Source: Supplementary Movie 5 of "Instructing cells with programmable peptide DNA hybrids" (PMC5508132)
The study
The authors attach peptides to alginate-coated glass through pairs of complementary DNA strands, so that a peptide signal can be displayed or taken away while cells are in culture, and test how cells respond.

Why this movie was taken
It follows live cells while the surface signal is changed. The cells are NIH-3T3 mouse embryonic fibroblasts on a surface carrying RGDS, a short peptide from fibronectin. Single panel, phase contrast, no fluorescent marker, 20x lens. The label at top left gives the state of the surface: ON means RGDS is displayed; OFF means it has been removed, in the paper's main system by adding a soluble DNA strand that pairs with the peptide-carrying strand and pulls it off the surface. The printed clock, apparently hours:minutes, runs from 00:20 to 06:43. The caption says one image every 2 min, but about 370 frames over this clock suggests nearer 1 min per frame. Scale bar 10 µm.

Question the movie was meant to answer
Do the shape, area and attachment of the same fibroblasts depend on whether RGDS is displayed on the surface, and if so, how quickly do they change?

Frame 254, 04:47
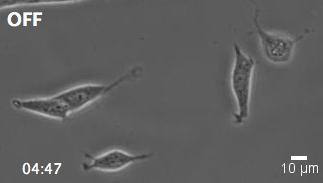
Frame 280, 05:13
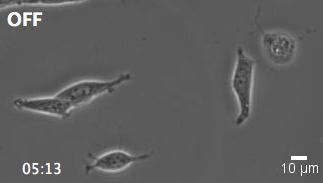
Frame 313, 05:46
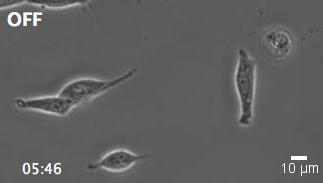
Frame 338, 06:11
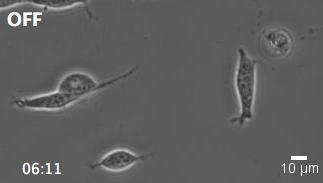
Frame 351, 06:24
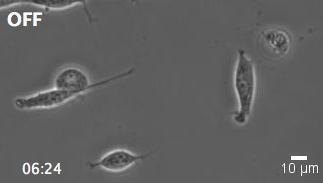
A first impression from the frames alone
One fibroblast may have taken over another's abandoned arm after RGDS removal. Seen: the most spread cell's arm thins to a thread by 04:47 and is dark and thick again by 04:57. From 05:18 a distinct dark line along that cell's lower margin links the arm to the neighbour. When the arm disappears at 06:40, it is the neighbour's body that shortens. Inference: the neighbour grew along the other cell's retraction fibre, so a track left by one cell became a foothold for another on a surface whose designed ligand had been removed. The knobs that move along the lower margin at about 05:01-05:13 could be the neighbour's advancing tip rather than spikes of the spread cell. Known: cells can re-spread along their own retraction fibres after mitosis; a change of owner would be less usual.

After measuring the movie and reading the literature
Did one fibroblast inherit another's abandoned arm?
After the sticky peptide was removed, one mouse fibroblast pulled back and left a thin thread that thickened again within minutes and snapped about two hours later, but the movie cannot show whether the thickened arm still belonged to that cell or had been taken over by its neighbour.

The test this claim needs, whose membrane fills the arm, cannot be run in an unlabelled phase movie, and the stand-in tests were neutral or went against it. There is one event, in one pair of cells.

What is seen is clear enough. When RGDS is removed, the most spread fibroblast withdraws and leaves a thread attached at its old tip. Between about frames 249 and 278 the thread darkens two- to four-fold along its length. It stays until frame 366 and is gone in the next.

The proposed cause was a neighbour growing along the thread. The refilling does not look like that. Dark swellings drift from tip towards base over frames 257-264, and the knob offered as the neighbour's tip leaves from the base of the arm and returns to it. No front leaves the neighbour.

Two features do favour a takeover. From about frame 257 a strand in line with the arm is parted by a pale slit from the spread cell's tip, and it stays in place while that cell rounds up and withdraws. At 336-352 the neighbour seems by eye to taper into a dark band below the rounding cell.

I then tested the geometry that I had first counted in favour. In 17 of 17 measured frames from 350 to 366 the arm's line passes off-centre beneath the sphere and on towards the neighbour. But in 5 of 5 frames before refilling (240-248), when the arm plainly belonged to the spread cell, its line already passed 4-8 px below that cell's nucleolus. A second rounding cell in the field also becomes round with its own thread joining off-centre. And darkness along the arm line is interrupted between sphere and neighbour in 8 of 8 frames. A bent strand or the halo could hide a join, but a join has not been shown. The recoil does not decide it: the neighbour's axis falls from 31.6 to 19.2 px, yet the sphere jumps about 7 px too, as expected if all were linked in a chain.

The ordinary reading, a cell re-thickening its own retraction fibre, is slightly favoured at about 0.5; neighbour ownership by the end is about 0.4, and active extension along the fibre after RGDS removal 0.3. The cells overlapped throughout ON, so an earlier process underneath is not excluded.

The paper shows this field as stills in Figure 2c without the arm event. Its fibronectin data make a secreted track possible, but do not test it. The nearest opened work shows MDCK cells using footprints left by others. What would be new is live occupation of another cell's fibre, and that remains unproved. Two membrane colours would settle it.

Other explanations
(1) Neighbour's process lay along the fibre and owned or carried the arm at the end (about 0.4, lowered from my first draft's 0.55-0.6; it includes a mixed history in which the spread cell refilled the arm and the neighbour followed). For: persistent separate strand, taper, arm line running into the neighbour in frames 350-366 (offset 0.73 +/- 0.07 sphere radii, n=17), neighbour shortening. Against: that offset is not specific, since BEFORE refilling, when the arm was plainly the spread cell's, its line already passed 4.0-8.3 px below that cell's nucleolus in 5 of 5 frames 240-248, and another rounding cell (top right, frames 280-300) also becomes round with its own thread meeting its edge off-centre (1 of 1 control cell, by eye). No bulge of the sphere on the arm side is therefore not specific either. The break in 8 of 8 frames and the lack of an outgoing front also count against; a bent strand or halo could hide the join. (2) The neighbour's process already lay below before OFF: cells overlap through the ON phase, not excluded; a sub-case of 1. (3) Halo, drift or focus makes the slit and strand (about 0.1): unlikely for something lasting over an hour after alignment, but phase halo makes its edges untrustworthy.

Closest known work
Nearest, PMC8257581 (opened): MDCK cells leave long-lived footprints containing fibronectin and laminin, and a second batch of cells spreads and moves more readily on them. Same: one cell uses what another left. Differs: first cells removed, printed fibronectin, no retraction fibre. 
PMC7552779 (opened): corneal fibroblasts leave fibronectin tracks used by other cells in fibrin. Differs: 3D, no ligand removal. 
PMC10165398 (opened): HeLa cells made to de-adhere round up leaving retraction fibres; nearest for the favoured, ordinary reading. Differs: no refilling and no neighbour described in the passages read. 
PMC7614879 (abstract only): retraction fibres as shape memory at mitosis. PMC7213982 (abstract only): contact following in Dictyostelium. 
Left as new if a takeover were proved: live occupation of another cell's still-attached retraction fibre after ligand removal. Nine title/abstract searches found no such report; that is limited evidence.

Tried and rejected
Recoil as proof of ownership: both cells moved, and a chain predicts the same. Knobs as the neighbour's tip: out and back from the arm base. Round sphere and off-centre arm as proof that the arm was not the spread cell's: my first circle fit left out most of the arm-facing arc; the repeat covering it gives no consistent outward bulge at frames 354-366 (mostly -0.5 to -4 px at 10-50 degrees, with isolated +2.8 and +3.2 at one angle in 360 and 362, probably the arm edge), while earlier frames (336-344) are domes that a circle does not fit. The off-centre line was already present before refilling and a control cell looks alike. Arm continuity along a straight line: broken in 8 of 8 frames. Fixed-line margin kymograph, slit-depth score (noisy between positions) and background registration (correlations mostly 0.2-0.7) not relied on. Neighbour area after masking the sphere is biased and was already falling over 356-366, so only the jump at 366-368 is used.

